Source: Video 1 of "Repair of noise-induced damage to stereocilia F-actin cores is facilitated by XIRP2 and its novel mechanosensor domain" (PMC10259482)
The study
The authors examine noise-induced damage to the F-actin cores of mouse hair cell stereocilia and what XIRP2 does there. They also use cultured fibroblasts, where a laser can locally strain actin stress fibers, to test how XIRP2 and parts of it respond.

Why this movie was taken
It tests the full-length protein; the isolated LIM domain and C-terminal domain were filmed separately. A live human foreskin fibroblast co-expresses mApple-actin (left panel, "Actin") and EGFP-tagged full-length XIRP2 (right panel, "Xirp2 FL"), same field. The grayscale appears inverted (darker = more signal), though the paper does not say so. Spinning disk confocal, channels alternating, about one image every 2 s; printed clock (min:s) 00:00 to 03:24. After about 30 s of steady state, a 5 µm line over stress fibers is hit with a 405 nm laser for 1.5 s, probably near the panel centre. Scale bar 5 µm.

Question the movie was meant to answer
Does the distribution of full-length XIRP2 change at a laser-induced stress fiber strain site, and if so where and when?

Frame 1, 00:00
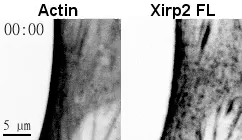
The fibroblast is a contractile cell whose stress fibers, bundles of actin filaments crosslinked by α-actinin and pulled by non-muscle myosin II, hold it under tension between focal adhesions. Its smooth, slightly concave free edge is lined by one very thick actin bundle, the shape expected of a peripheral arc under line tension, while thinner fibers run obliquely through the cell behind it.

Before any laser damage, full-length XIRP2 already decorates this network: it is dense along the edge bundle, follows the inner fibers, and forms small puncta in the cytoplasm that are much less obvious in the actin channel. Binding to intact actin is expected, since Xin repeats in this family bind and bundle filaments. XIRP2 is also concentrated in a few elongated plaques in line with fibers, where actin is not equally enriched; these are probably focal adhesions, though no adhesion marker is present to confirm it.

The 405 nm line should locally weaken the fibers so that myosin pulls the damaged segment apart. In other work, LIM proteins such as zyxin gather at such sites within seconds to minutes, apparently by recognising strained filaments. The question is whether XIRP2, already bound along much of this actin, can redistribute to new strain. For now, the bundle is continuous, with no discrete break visible.

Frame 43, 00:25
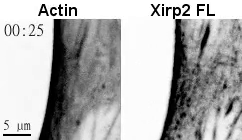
The fibroblast is still in its resting state: the edge bundle holds the same smooth curve and shows no break, so its tension appears balanced and the laser has probably not fired yet. XIRP2 keeps the same density along this bundle and in the elongated plaques, which barely move over 25 s. That stability fits anchored, adhesion-like structures.

Most cytoplasmic XIRP2 puncta behave differently. They shift, appear and fade within seconds, and those just inside the edge bundle look somewhat coarser and more discrete by 00:25. A few last longer. One prominent punctum deeper in the cell coincides with a compact actin spot through nearly the whole 25 s, wandering by about half a micrometre, so some puncta do carry actin, perhaps as actin foci or actin-coated vesicles. Part of the flicker could come from structures passing through the thin confocal plane.

This baseline matters: a strain response must be stronger than this punctate turnover, persist, and sit on a damaged fiber. Nothing here meets that standard.

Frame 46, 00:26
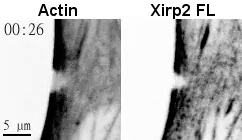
The laser has now hit the edge bundle, and the cell has lost a stretch of its main load-bearing actin within one frame interval. Actin shows a gap of about 4 µm with blunt ends, too wide for a narrow cut alone if the line crossed the bundle, so myosin tension and elastic recoil have probably pulled the stumps apart. Bleaching along the exposed line could mimic this; continued separation would favour real mechanical failure. Faint actin signal still marks a margin across the gap. The edge gives way inward by no more than about half a micrometre, as expected when a concave arc loses line tension, so it has not collapsed.

XIRP2 is lost from the same place, as expected for a protein bound to that bundle. Its gap is somewhat shorter, about 3 µm, perhaps because the alternating channels caught different moments of recoil. No XIRP2 build-up is visible at the damage, though the very dense stumps could hide modest enrichment. The plaques stay within about 0.2 µm of their places. The deeper actin-XIRP2 punctum, steady until now, fades in this same interval; the jolt of recoil may have moved it out of the focal plane, or the timing may be chance.

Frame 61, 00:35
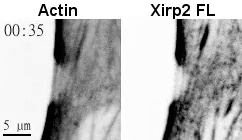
The severed edge bundle keeps retracting, which supports mechanical failure over bleaching alone: the actin gap grows from about 4 to nearly 7 µm in 9 s. XIRP2's gap opens most in the first 2 s and then more slowly, until the two channels nearly match, in keeping with the earlier idea that alternating acquisition caught recoil in progress. A fast step followed by slower opening fits viscoelastic release of myosin-generated tension. The upper stump becomes rounded and bulbous as it shortens, probably as its filaments contract and pack together, and XIRP2 travels with it, so its dense signal there need not mean new binding.

The margin still bridges the stumps. Faint actin streaks, and weaker XIRP2 streaks, now run lengthwise through the gap, perhaps on surviving or newly loaded filaments. XIRP2 there remains fainter than in the neighbouring cytoplasm, so this could be simple refilling of a depleted or bleached zone; strain-specific recruitment is not yet evident. The plaques stay anchored.

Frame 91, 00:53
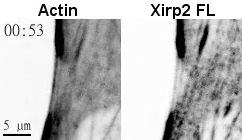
The fibroblast is rebuilding a load-bearing edge while its severed bundle still shortens. The actin gap widens from about 7 to about 10 µm in 18 s, more slowly than before, as expected when myosin-driven retraction continues after elastic tension has been released. The lower stump gives up more length, and the upper one slims, so the earlier bulb was not a lasting build-up of packed filaments.

A thin actin line becomes distinct along the free margin from about 00:40, joining the stumps while the edge keeps its concave curve, and within a few seconds it is denser than the cytoplasm behind it. It could be new polymerization, cortical actin drawn into alignment, or remnant filaments becoming visible; the curve suggests that it carries tension.

XIRP2 shows several faint lengthwise streaks in the gap, including one near the margin, but lags far behind actin there and stays well below the neighbouring cytoplasm. About 27 s after damage, this looks like gradual repopulation of filaments, not strong strain-site recruitment. The plaques have shifted together by under half a micrometre and keep their spacing, so nothing suggests that they have detached; this could be slight cell recoil or drift.

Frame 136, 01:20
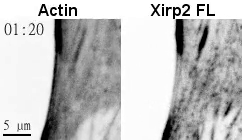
The fibroblast is now reinforcing its replacement edge. The thin actin line along the margin becomes a darker, thicker cable over 27 s, most clearly toward the lower stump, where it merges with the old bundle. Polymerization, or cortical filaments being gathered and aligned by myosin, could each produce this. The smooth concave margin fits a cable under load. Retraction of the old bundle is nearly spent: XIRP2's gap grows only from about 10 to 11.5 µm, and the upper stump thins further.

XIRP2 also gains ground in the gap, as the pale zone below the upper stump fills with fine lengthwise streaks. A faint XIRP2 line along the margin becomes separable from the strip just behind it by about 01:10, some 45 s after damage, and keeps strengthening. It is still paler than the deeper cytoplasm and far behind the actin cable. XIRP2 therefore seems to join the rebuilt actin early but slowly, perhaps because most of it is held on existing structures. The coarse clumps beside the lower stump disperse, so they were not lasting strain-site accumulations. A ring-like XIRP2 cluster beyond the lower tip of the upper plaque keeps its place and shape throughout, unlike the flickering puncta; its identity is unclear.

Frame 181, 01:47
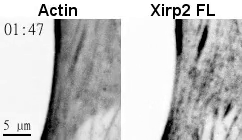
The fibroblast has restored a continuous actin cable between the stumps, and XIRP2 is loading onto it. The replacement actin darkens along its whole length until the old upper stump is hard to distinguish from the cable. The XIRP2-marked stump ends barely move, so retraction has essentially stopped and the new cable probably carries much of the edge tension.

The faint XIRP2 line along the margin continues its steady rise. From about 01:29 it is a distinct narrow band, first clear just below the upper stump, and from about 01:35 its middle is denser than the cytoplasm behind it; by 01:47 it can be traced toward the lower stump. It persists and follows the repaired edge, unlike the flickering puncta, but remains far weaker than on the old bundle. Actin rose earlier and more strongly, so this could be XIRP2 binding newly assembled filaments as readily as sensing strained ones. About 81 s after damage, XIRP2 is clearly returning to the site, but selective enrichment over actin is not shown. The plaques remain anchored.

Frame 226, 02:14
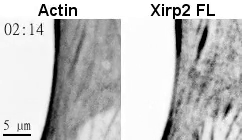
The fibroblast keeps consolidating its repaired edge, and XIRP2 is now loading along the whole replacement cable. The band that was faint at 01:47 darkens steadily over 27 s into a continuous line along the margin, most strongly next to the two stumps. At the lower stump, dense XIRP2 now tapers upward along the edge, so the gap is closing by filling in while the stumps stay nearly still.

Actin changes less visibly: the cable remains continuous, keeps its width in the middle and narrows toward the lower stump, where the old bundle also thins. Myosin may be compacting its filaments under tension, and the steady concave margin fits a loaded cable. The cable's actin signal is already near the display limit, so further filament gain could be hidden. Even so, actin was dense here well before XIRP2, which suggests that XIRP2 binding lags filament assembly. That could reflect slow exchange from existing structures, or recognition of filaments as they become bundled or strained. About 108 s after damage, XIRP2 is still well below its density on the old bundle. The large plaques stay anchored, and an actin-XIRP2 punctum deeper in the cell weakens, as others did before.

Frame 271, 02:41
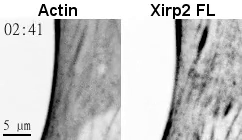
The fibroblast holds its repaired edge steady while XIRP2 continues to load onto the replacement cable. The XIRP2 band darkens gradually over 27 s, most strongly just below the upper stump, where a nearly continuous dense strip now runs several micrometres down the margin and makes the old stump end harder to identify. The middle to lower part stays thinner and paler. The actin cable and its concave curve barely change, so retraction or a shift of the edge does not explain the gain.

Loading that is strongest beside the stump could mean that XIRP2 exchanges from the old bundle onto neighbouring filaments, or that filaments there bundled first and offer more binding sites. Tension sensing remains possible, but actin looks close to display saturation, so enrichment relative to actin cannot be judged. At about 135 s after damage, this is slow, sustained accumulation, still below old-bundle density along most of the repair. The plaques remain anchored, and a deeper XIRP2 punctum appears, fades and returns, like the earlier flicker.

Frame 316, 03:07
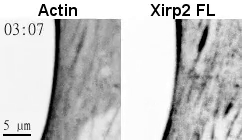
The fibroblast holds its repaired edge steady, and XIRP2 is still loading onto it. The actin cable keeps its smooth curve and thickness. Over 26 s the XIRP2 band darkens through its upper and middle parts about as fast as in the previous interval, and the dense part below the upper stump extends further down. Only the stretch nearer the lower stump begins to slow. The middle remains thinner and paler than the old bundle about 161 s after damage. Sustained gain with no edge movement fits continued binding to a stable cable that still has free sites; it does not separate strain sensing from ordinary filament binding.

Deeper in the cell, an XIRP2 punctum drifts by under 1 µm, and from about 02:53 a small actin focus appears with it. This is another case of actin-associated puncta, away from the damage and so probably ordinary turnover. The ring-like XIRP2 cluster near the upper plaque, by contrast, loses its round outline and spreads into a short strand across the fibers. The plaques remain anchored, so the damage has not visibly disturbed these probable adhesions.

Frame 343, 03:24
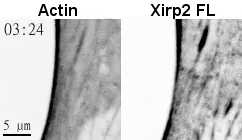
The fibroblast ends the movie with its repaired edge stable. The actin cable keeps its concave curve and continuity over the last 17 s, so its tension appears balanced again. XIRP2 forms a continuous band along it, still thinner in the middle than on the old bundle about 178 s after damage. The band's upper and middle parts are still gaining, while the stretch nearer the lower stump no longer rises, so loading is uneven and not complete when the movie stops.

The deeper actin-XIRP2 punctum fades in both channels, in keeping with ordinary turnover. A small XIRP2 focus beside the upper part of the repaired edge instead grows through these seconds without a clear actin counterpart; whether it lasts cannot be told. The plaques remain anchored.

Full-length XIRP2 therefore does redistribute: it is lost with the severed bundle, separates as a faint marginal line about 45 s after damage, exceeds the cytoplasm behind it after about 70 s, and stays. Whether it recognises strained filaments or simply binds rebuilt actin would require XIRP2-to-actin ratios and comparison with the isolated domains.

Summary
The fibroblast's concave edge carries a thick contractile actin bundle, already decorated by XIRP2. XIRP2 also marks inner fibers, mostly short-lived puncta and elongated, probably adhesive plaques. Until 00:25 this arrangement is stable apart from the puncta. At 00:26 the laser breaks the edge bundle, both proteins are lost from the gap, and the margin sinks inward by no more than about half a micrometre without collapsing. The stumps pull apart quickly, then more slowly: the actin gap is about 4 µm at once, 7 µm by 00:35 and 10 µm by 00:53, as expected for elastic recoil followed by myosin-driven retraction. A thin actin line joins the stumps from about 00:40 and is a clear cable by 01:20, through polymerization, gathering of cortical filaments, or both. XIRP2 refills the gap slowly: a faint marginal line is separable by about 01:10, exceeds the cytoplasm behind it from about 01:35, and is still gaining in its upper and middle parts at 03:24. The cell thus restores a continuous edge cable, thinner than the original, and XIRP2 loads onto it behind actin. The plaques keep their spacing and shift together by under half a micrometre.

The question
The movie answers partly. Full-length XIRP2 does change at the damage site: it disappears with the severed bundle (00:26–00:35), then returns steadily along the replacement cable, distinct from its surroundings about 45 s after damage and denser than the cytoplasm after about 70 s. At 02:41 and 03:24 the band is continuous, densest near the stumps and thinner in the middle. The where and when are clear. Strain-specific recruitment is not: I see no rapid focal enrichment, XIRP2 stays below old-bundle density in the middle, and actin is near display saturation from about 01:47. Binding to rebuilt filaments explains the sequence equally well. The companion films show the contrast: the isolated C-terminal domain exceeds its pre-damage level within about 15 s and becomes an intense band where actin remains pale, while the isolated LIM domain shows no obvious build-up. They are single cells with different expression.

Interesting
1. XIRP2 lags behind actin on the new cable: actin passes the density of the cytoplasm behind it at about 00:42, XIRP2 only at about 01:35. Since the isolated C-terminal domain is much faster, full-length XIRP2 may be held on existing filaments by its Xin repeats, or its C-terminus may be partly masked. In other work, full-length Prickle2 also fails to follow stressed actin as its LIM region does [PMC12157626]. The lag is clear; its cause is a guess. XIRP2-to-actin ratios in one cell, FRAP, and constructs lacking the repeats would help to separate these.

2. The edge bundle thins well beyond the gap. Near the upper plaque it falls from about 2 µm to under 1 µm wide, yet the margin keeps a similar curve. The severed filaments may have retracted past the plaque while a thinner cable takes over much of the load. The thinning is clear, the load transfer a guess. A second cut with recoil measurement, or traction force microscopy, would test it.

3. Coarse XIRP2 puncta beside the lower part of the edge bundle give way to finer signal, mostly as the lower stump retracts, and continue to fade through 03:24. Actin falls in the same strip while deeper puncta keep their contrast, so bleaching or focus drift alone is unlikely. The inner layer of the bundle may simply withdraw with the stump, or XIRP2 may leave puncta for aligning filaments. Confidence in the cause is low; z-stacks and photoconvertible XIRP2 would test it.

